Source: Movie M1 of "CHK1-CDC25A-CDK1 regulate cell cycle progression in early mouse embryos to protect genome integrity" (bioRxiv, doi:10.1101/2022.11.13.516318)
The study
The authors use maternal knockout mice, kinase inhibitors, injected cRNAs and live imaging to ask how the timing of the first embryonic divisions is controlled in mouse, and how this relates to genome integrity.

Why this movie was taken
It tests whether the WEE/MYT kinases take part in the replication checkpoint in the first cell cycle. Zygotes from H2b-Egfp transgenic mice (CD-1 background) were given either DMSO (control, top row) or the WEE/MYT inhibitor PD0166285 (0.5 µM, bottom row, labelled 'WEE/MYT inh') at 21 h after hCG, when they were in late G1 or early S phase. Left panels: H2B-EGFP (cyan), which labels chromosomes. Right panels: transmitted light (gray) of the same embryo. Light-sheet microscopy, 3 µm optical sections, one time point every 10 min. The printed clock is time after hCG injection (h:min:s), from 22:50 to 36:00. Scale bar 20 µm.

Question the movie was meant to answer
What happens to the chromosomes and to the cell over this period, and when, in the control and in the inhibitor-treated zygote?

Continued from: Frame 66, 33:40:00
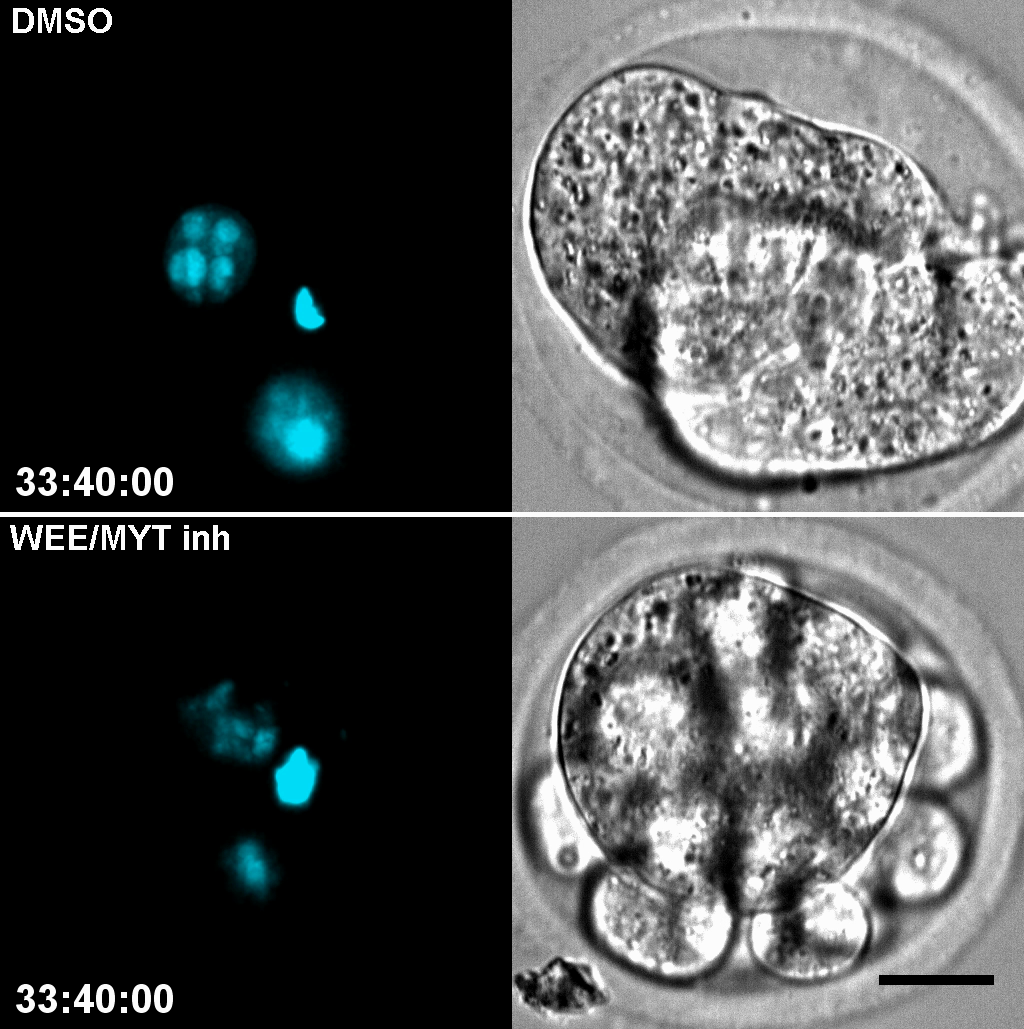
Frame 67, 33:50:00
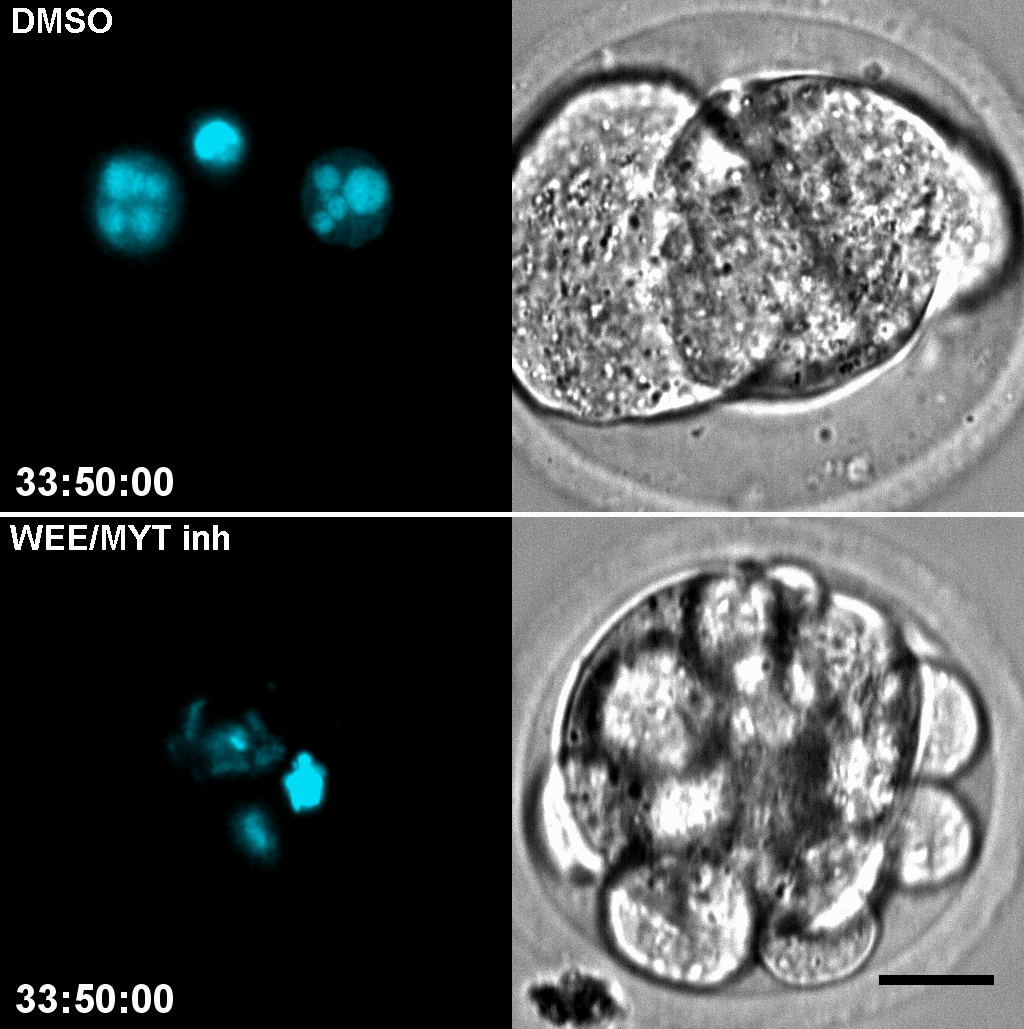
The control's daughter nuclei are settled in early interphase, about 15-16 µm wide, and the embryo's turn brings the sister nucleus into focus. What looked like a single dominant body at 33:40 is one large H2B-rich body, about 7-8 µm across, plus three smaller round ones, as at 33:30, so the nucleolus precursor bodies have not fused into one. Their unequal sizes probably reflect uneven assembly or merging after mitosis. The polar body chromatin looks larger but blurred, so decondensation need not be involved.

The treated cell's chromatin is still disorganised. The cluster spreads into short strands and spots around one brighter focus, with no round nucleus, more than an hour and a half after fragmentation began. The fainter patch, probably polar body chromatin, appears about 8 µm nearer to it, which a tilt of the embryo could produce. The pale internal patches now have sharper edges while the rim lobes mostly keep their places. That fits lobes overlapping the large mass and coming into focus, but new clefts cutting it cannot be excluded.

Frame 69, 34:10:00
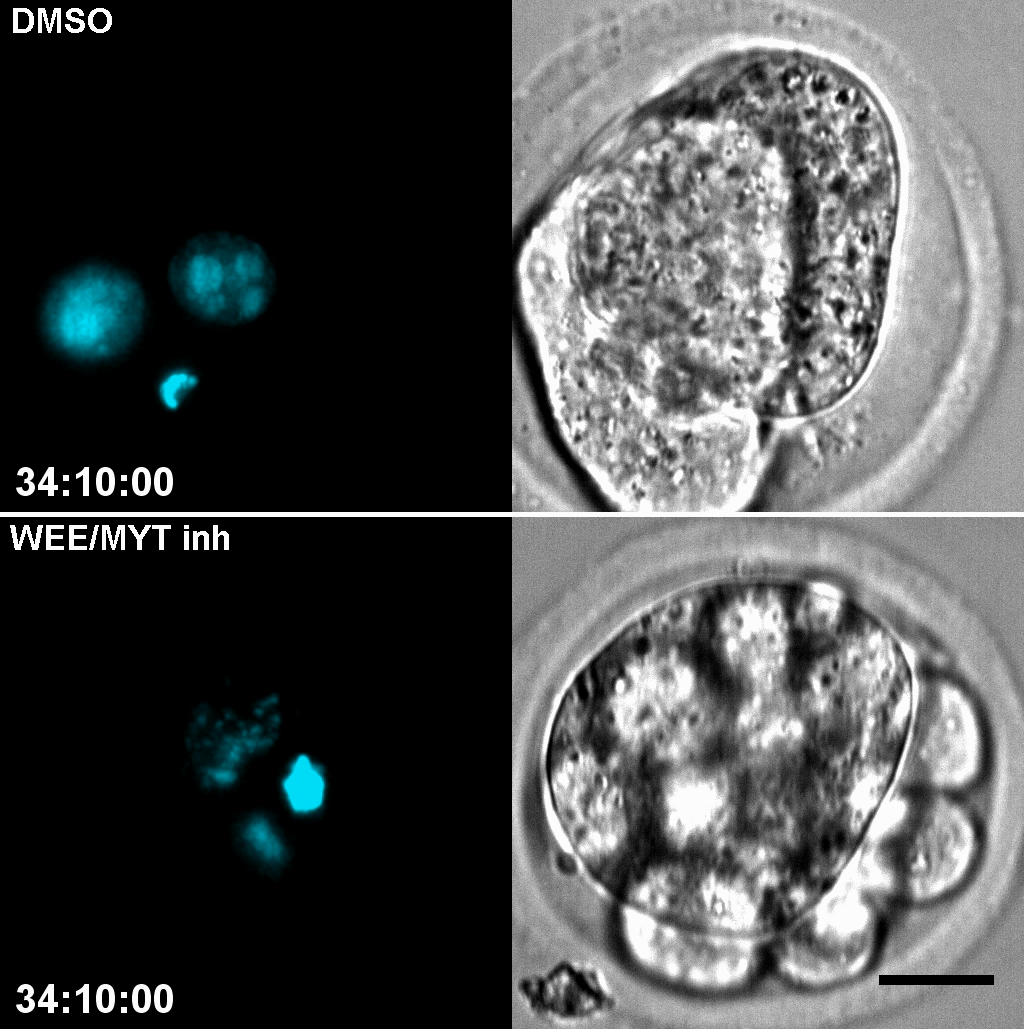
The treated cell still cannot organise its chromatin into a nucleus, and it keeps one large body of cytoplasm. By 34:10 a single smooth outline about 65 µm wide runs continuously across the lower lobe, and the pale internal patches soften again. This supports overlapping lobes over new clefts. Rim lobes on the opposite side are no longer distinct, through tilt or possible resorption. The chromatin cluster loses its brighter focus and becomes many fine spots, probably fragmented or unevenly decondensed chromosomes. The fainter patch comes within about 11 µm of the cluster at 34:00 but is about 16 µm away again by 34:10, so the two swing relative to each other, probably as the embryo tilts, and do not join.

The control's daughter nuclei remain in interphase, perhaps slightly larger at 15-18 µm, consistent with protein import and chromatin decondensation. Several nucleolus precursor bodies persist in the sharper nucleus as the embryo turns; its sister's haze probably reflects focus. The polar body chromatin is a compact crescent again, confirming that its enlargement at 33:50 was blur.

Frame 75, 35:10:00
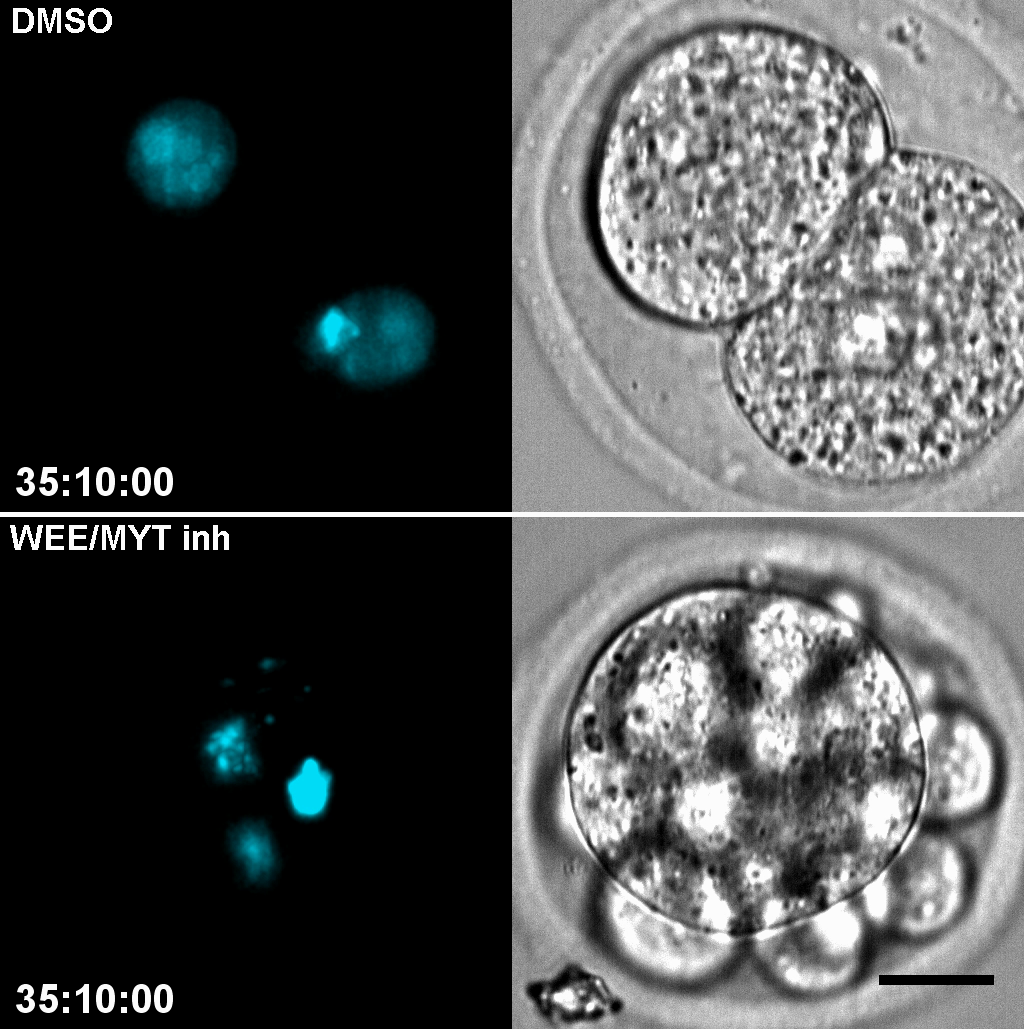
The treated cell's main cytoplasmic body rounds up instead of dividing. Its angular outline at 34:10 is nearly circular by 34:40 and about 60 µm wide by 35:10, with no central furrow, while the rim lobes persist. This fits cortical tension becoming more even. The pale patches keep roughly their places as the outline changes, consistent with overlapping lobes.

Its scattered chromatin gathers from about 16 µm across to a spotted cluster about 9 µm wide, leaving a few faint specks behind. With the rounding, this could mean renewed CDK1 activity, but incomplete mitotic exit or apoptotic compaction is equally possible, and no nucleus forms. The fainter patch closes on the cluster and separates again, so they have not merged.

The control's daughter nuclei remain round, about 18-19 µm wide, with less contrasted H2B-rich bodies, consistent with early interphase. Embryo rotation now shows the blastomeres side by side, which explains most of the wider apparent nuclear spacing. The polar body chromatin overlies one nucleus without being part of it.

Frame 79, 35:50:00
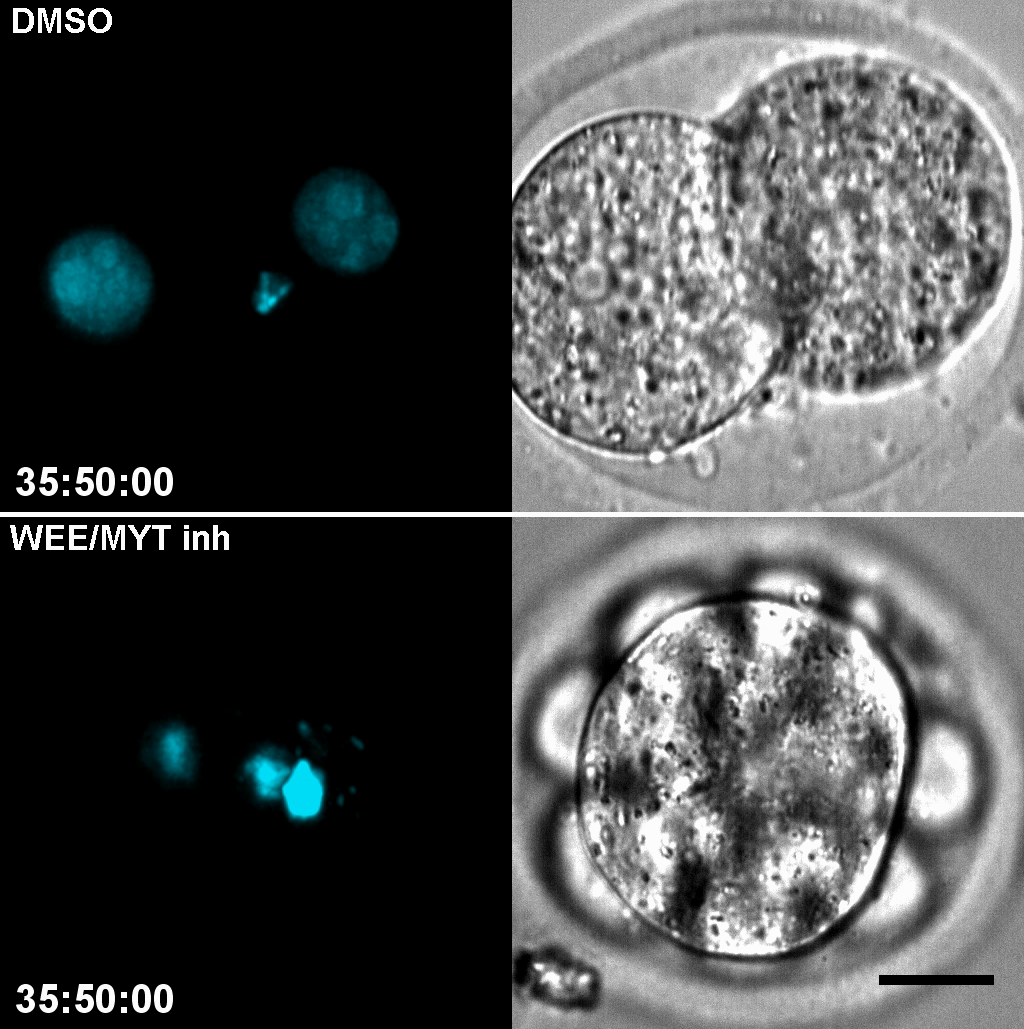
The control's two-cell embryo holds in early interphase. Both daughter nuclei stay round and about 18 µm wide, so their post-mitotic swelling has levelled off. H2B-EGFP is fairly even across each, with only modest round enrichments, as expected of decondensed chromatin. In one blastomere, a round body about 7 µm across in transmitted light lies within the nucleus, probably a nucleolus precursor body. The polar body chromatin is back in the cleft.

The treated cell remains undivided and without a recognisable nucleus. Its spotted chromatin cluster loosens slightly through 35:40, weakening the idea that the earlier gathering marked renewed mitotic entry. By 35:50 the embryo has rolled: patch, cluster and specks keep their order and rough spacing but are turned about a quarter circle, and the rim lobes appear on both sides of the still-rounded body. The cluster's approach to the bright mass is therefore rotation, not chromatin movement. The mass itself hardly moves, as expected of fluorescent debris lying outside the cell.

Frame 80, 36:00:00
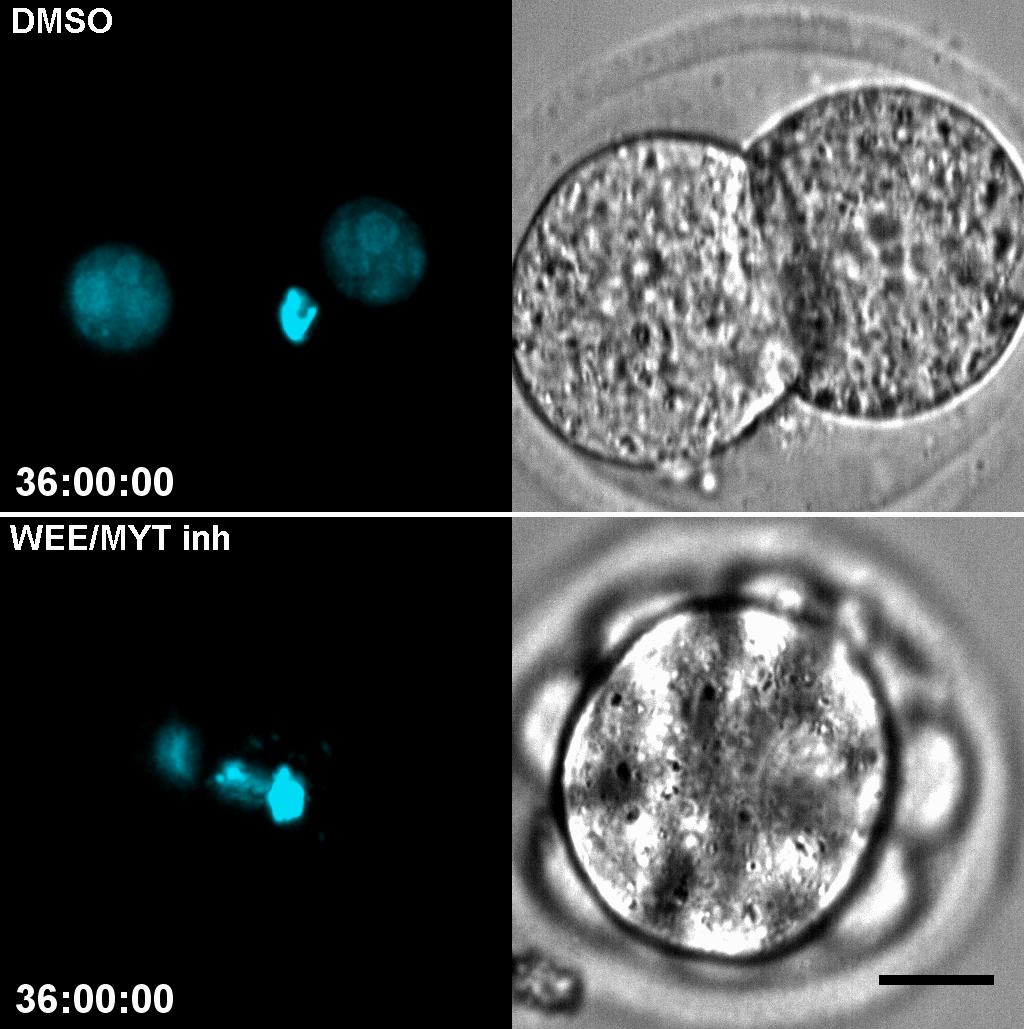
By the end of the movie the control has completed one division, while the treated cell remains undivided, with no recognisable nucleus. The control's daughter nuclei stay round and about 18 µm wide. In one, a round H2B-rich body matches a transmitted-light body, consistent with a persisting nucleolus precursor body in interphase. The polar body chromatin brightens, probably because it came back into focus.

The treated cell's chromatin cluster looks elongated, and its gap from the fainter patch narrows by about 5 µm. Specks and cluster shift together while the rim lobes keep their order, so slight tilting is more likely than chromatin pulling together. The external fluorescent debris shifts slightly with the rest of the field and still partly hides the cluster.

Overall, inhibition advanced mitotic entry by more than six hours and was followed by failed segregation and fragmentation. This supports WEE/MYT restraining CDK1, though one embryo without a replication marker cannot prove that S phase was unfinished.

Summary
WEE1 and MYT1 normally restrain CDK1, helping to keep mitosis behind DNA replication. The control zygote kept two intact pronuclei until about 30:10, condensed thread-like chromosomes by 30:30, and united the parental sets by 31:00. It formed a plate by 31:40-31:50, separated its chromatin by 32:00, and had two blastomeres by 32:20. Its daughter nuclei then re-formed, growing to about 18 µm with probable nucleolus precursor bodies.

With PD0166285, condensation and probable envelope breakdown came at 23:30-24:00, consistent with CDK1 released from inhibitory phosphorylation. By 25:40 the chromatin was many scattered spots, and no clear metaphase plate or bipolar anaphase followed. Near 26:30-26:40 the chromatin lay under the cortex, which briefly flattened and bulged. The apparent pair of bands at 27:50 was probably the cell's chromatin plus polar body chromatin, and the rounded domain at 30:30 kept its spots and did not last. At 31:30-32:30 the chromatin broke up and the cortex formed many lobes, probably through disordered mitotic exit. A large, rounded cytoplasmic body with rim lobes and disorganised chromatin remained at 36:00. The intensely bright mass from 26:40 onward is probably external debris, and the treated H2B image at 28:20 repeats that of 26:40.

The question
The movie answers the descriptive question clearly for this pair of embryos. The control holds intact pronuclei at 22:50 and 28:50, enters mitosis at 30:10-30:30, separates its chromosomes by 32:00 and divides by 32:20; frames from 32:50 to 36:00 show orderly nuclear re-formation. The treated zygote enters mitosis more than six hours earlier, shows scattered chromatin from 25:40 (still at 28:50), then fragments from about 32:10 without recognisable nuclei (32:50, 36:00).

It only partly supports the replication-checkpoint role. Early entry fits loss of the WEE/MYT brake, and in mice CDK1 that cannot be inhibited by phosphorylation causes mitotic events and chromosome fragmentation in S phase (PMC6756125). But here neither replication nor CDK1 phosphorylation is shown, PD0166285 may hit other kinases, and each condition has one embryo.

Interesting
1. The treated cortex becomes lobed at about 32:10, just as the control cleaves, although their mitotic entries differ by over six hours. A cytoplasmic clock might time contractility independently of mitotic entry. Against this, an embryo with a fragmented genome in another movie of the study (M6) becomes lobed only at 36:50-37:20, about three hours after its two-cell chromatin scatters, so lobing may simply follow failed mitosis. Confidence is low; coincidence or apoptosis is also possible. Test: image cortical tension, cyclin B and caspase in many embryos, with and without nuclei, varying inhibitor timing.

2. The pronuclei seem slightly asynchronous: the smaller changes first in the treated zygote (23:30), whereas the larger may lead in the control (30:30). Parental chromatin could differ in replication or sensitivity to CDK1. Confidence is low. Test: parent-specific chromatin labels with PCNA imaging.

3. H2B-EGFP concentrates in round bodies in pronuclei and early daughter nuclei, matching transmitted-light bodies (33:30). Nucleolus precursor bodies may store histone. Confidence is high for the match, moderate for identity, low for storage. Test: NPM2 staining, FRAP and endogenous H2B immunostaining.

